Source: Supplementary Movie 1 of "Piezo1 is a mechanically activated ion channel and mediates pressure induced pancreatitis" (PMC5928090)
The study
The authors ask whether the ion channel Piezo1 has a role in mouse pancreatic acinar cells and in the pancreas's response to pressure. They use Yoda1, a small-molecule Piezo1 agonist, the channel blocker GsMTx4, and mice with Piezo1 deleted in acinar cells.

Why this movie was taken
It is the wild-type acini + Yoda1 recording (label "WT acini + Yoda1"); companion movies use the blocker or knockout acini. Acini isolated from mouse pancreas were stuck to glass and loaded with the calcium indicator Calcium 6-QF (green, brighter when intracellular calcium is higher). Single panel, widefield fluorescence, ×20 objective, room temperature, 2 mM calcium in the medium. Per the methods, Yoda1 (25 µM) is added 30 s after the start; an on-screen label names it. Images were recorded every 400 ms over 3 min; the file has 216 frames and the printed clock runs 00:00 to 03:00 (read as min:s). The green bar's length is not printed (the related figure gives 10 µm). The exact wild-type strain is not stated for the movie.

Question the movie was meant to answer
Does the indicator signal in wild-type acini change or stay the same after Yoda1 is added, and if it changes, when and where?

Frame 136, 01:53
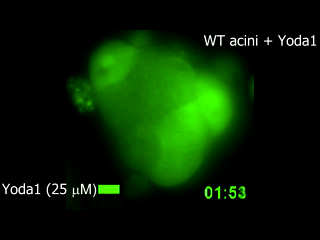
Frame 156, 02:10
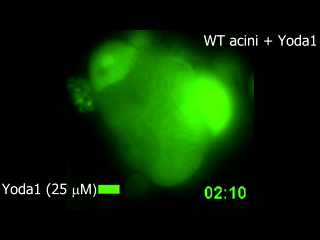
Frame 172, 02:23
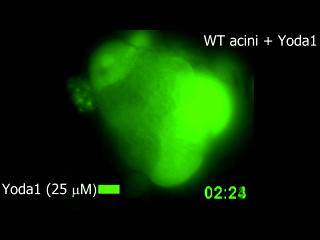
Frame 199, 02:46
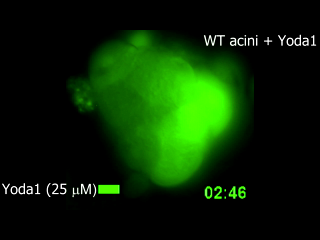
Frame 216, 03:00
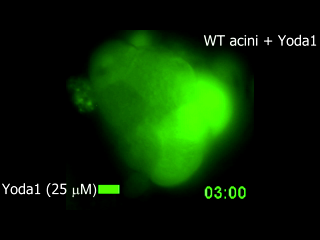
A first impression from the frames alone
Calcium events in separated cells seem to cluster in time. Seen: brief events in cells on different sides of the acinus fall within a few seconds of each other. At about 01:32-01:34 a central cell and the lower lobe rise briefly while the far lobe is still filling. At about 01:54-01:57 the outer lobe starts its steepest climb, the lower lobe spikes and a central cell spikes. At about 02:54-02:56 a central cell spikes, a second steps up and the outer lobe's rim rebrightens. Cells between them stay dimmer. The earlier notes call the response staggered and cell by cell, but there may be hidden coordination. Inference: a weak shared trigger could reach all cells, such as a released messenger, IP3 through gap junctions, a pressure change in a shared lumen or a bath disturbance, with only cells near threshold firing. Three groupings in one busy record could be chance, and small illumination steps could mimic part of it.

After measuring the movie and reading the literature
Distant cells' calcium spikes: no excess coincidence detected
In one clump of mouse pancreas cells treated with Yoda1, calcium spikes in cells far apart sometimes fall within seconds of each other, but counting spike onsets gives no clear excess over independent cells; close neighbours rise together more than expected, and blurred light could explain part of that.

The question was whether calcium events in separated cells of a Yoda1-treated acinus fall together more often than independent cells would. The evidence is one acinus, 11 regions and 32 onsets; the tests that would show a cause (gap-junction block, apyrase, steady perfusion, vehicle) cannot be run.

The events are real. Difference images and component maps resolve cell-shaped patches. In the first group the far lobe rises at frame 109.6, a central cell at 110.2 and the lower tip at 112.5, while cells between barely change. In the second, a patch spreads outward through the lower lobe before the central cell fires at 139.7. In the third, the central cell precedes a near neighbour by three frames, and the outer rim follows only at 214.9. So two of three groups are tight. Whole-field brightness steps occur at 78-80 and 150-151, away from all three.

Counting onsets, distant clustering was not detected. Among 32 pairs at least 60 pixels apart, 14 coincidences fell within two frames against 10.6 expected, and 19 against 18.9 within four. A random seven-frame window holds two distant active cells 37% of the time, against 44% by chance. Pairs under 45 pixels are in excess, 12 against 5.0, but this weakens under several blur corrections, so local spread is not separated from blur.

One measurement goes against this reading. Correlation of rising slopes at 60-90 pixels (15 pairs) exceeds both free and local shuffles and survives subtraction of the speckled body or a local annulus. It disappears with field subtraction, which may over-correct, is not significant beyond 90 pixels against local shifts, and does not depend on any named group. A trigger reaching every cell should not fade with distance; blur or slow shared trends could. Planted triggers show that strong sharing would usually be caught with three triggers (92%) but weak sharing often missed (33-59%).

The companion movies agree on onsets: distant coincidences were 0 against 1.3 expected in the knockout and 5 against 5.4 with GsMTx4. Their raw slope correlations are also raised, and also vanish with field subtraction. The knockout has too few events to weigh heavily.

The paper shows mean rises and single traces, not cell timing; the supplementary pages viewed add none. Slice work already reports within-acinus synchrony under acetylcholine and cerulein. Verdict: real spikes; the named distant clusters are most likely coincidence (about 65%), and a weak trigger is unsupported rather than excluded.

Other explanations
1. Local spread of calcium signals between neighbours (about 20%). For: near-pair onset excess 12 vs 5.0 (12 pairs), still present after field-percentile-20 subtraction (24 vs 14.2, local p 0.003); far lobe leads C11 by 0.6 frame; outward spread within the lower lobe. Against: after speckled-body or field-50 subtraction the near excess is weaker (local p 0.14 and 0.08), and absent with annulus subtraction (p 0.22); C11 and lower tip are 103 px apart with quiet cells between; blur and shared cells not excluded. No coupling test.
2. Weak common trigger (messenger, lumen pressure, bath), about 10%. For: raw slope correlation at 60-90 px beats both nulls; opposite knockout cells rise in frames 209-230. Against: onset counts not in excess in 3 of 3 movies; correlation fades with distance, and a trigger reaching all cells should not; field subtraction removes it.
3. Illumination or focus steps as cause of the three groups (under 3%). Real steps at 78-80 and 150-151 but not at the groups. The second overlaps the L13 rise.
4. Scattered light: plausible for slow correlation and near pairs, not for C11's sharp spike, which falls while neighbours rise.

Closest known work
PMC9165796 (opened in passages), nearest: mouse pancreas slices under acetylcholine or cerulein; oscillations synchronized within but not between acini (median coactivity 0.64-0.73, acetylcholine), about half of tested cells active without stimulus; gap junctions, ATP release or stretch channels offered as routes. Same: within-acinus timing in mouse. Differs: secretagogues, confocal, hundreds of cells, strong synchrony. What is left as new: only the use of Yoda1, and there no excess onset coincidence between distant cells was detected. It cites Yule 1996 (intercellular waves) and Stauffer 1993 (gap junctions), not opened.
PMC5226819 (opened in passages): simulation of gap-junction synchronization among cells of different sensitivity; same idea as the proposed mechanism, no Yoda1 acini.
PMC9089793 (not opened; abstract): Piezo1 and Yoda1 calcium in pancreatic stellate cells. Nothing closer in searches.

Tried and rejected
Onset coincidence at three thresholds, two windows, two start frames; slope correlation with free and local shifts, field and annulus subtraction, dropping each group; planted-trigger power; distance bins, speckled-body and field subtraction for onsets and slopes in all three movies. The proposed refuting test was split: onset coincidences are not in excess, but slope correlation at 60-90 px does not vanish on subtracting the speckled body. My earlier view that only pairs under 45 px keep an excess was too strong: it holds for field subtraction only. Field subtraction can over-correct and drive distant correlations negative, so it is a bound. Many comparisons were made without correction. A check gave no output and a check maps were blank from scaling; redone in checks. Region identity as single cells is unproven; scale rests on the figure's 10 µm bar.

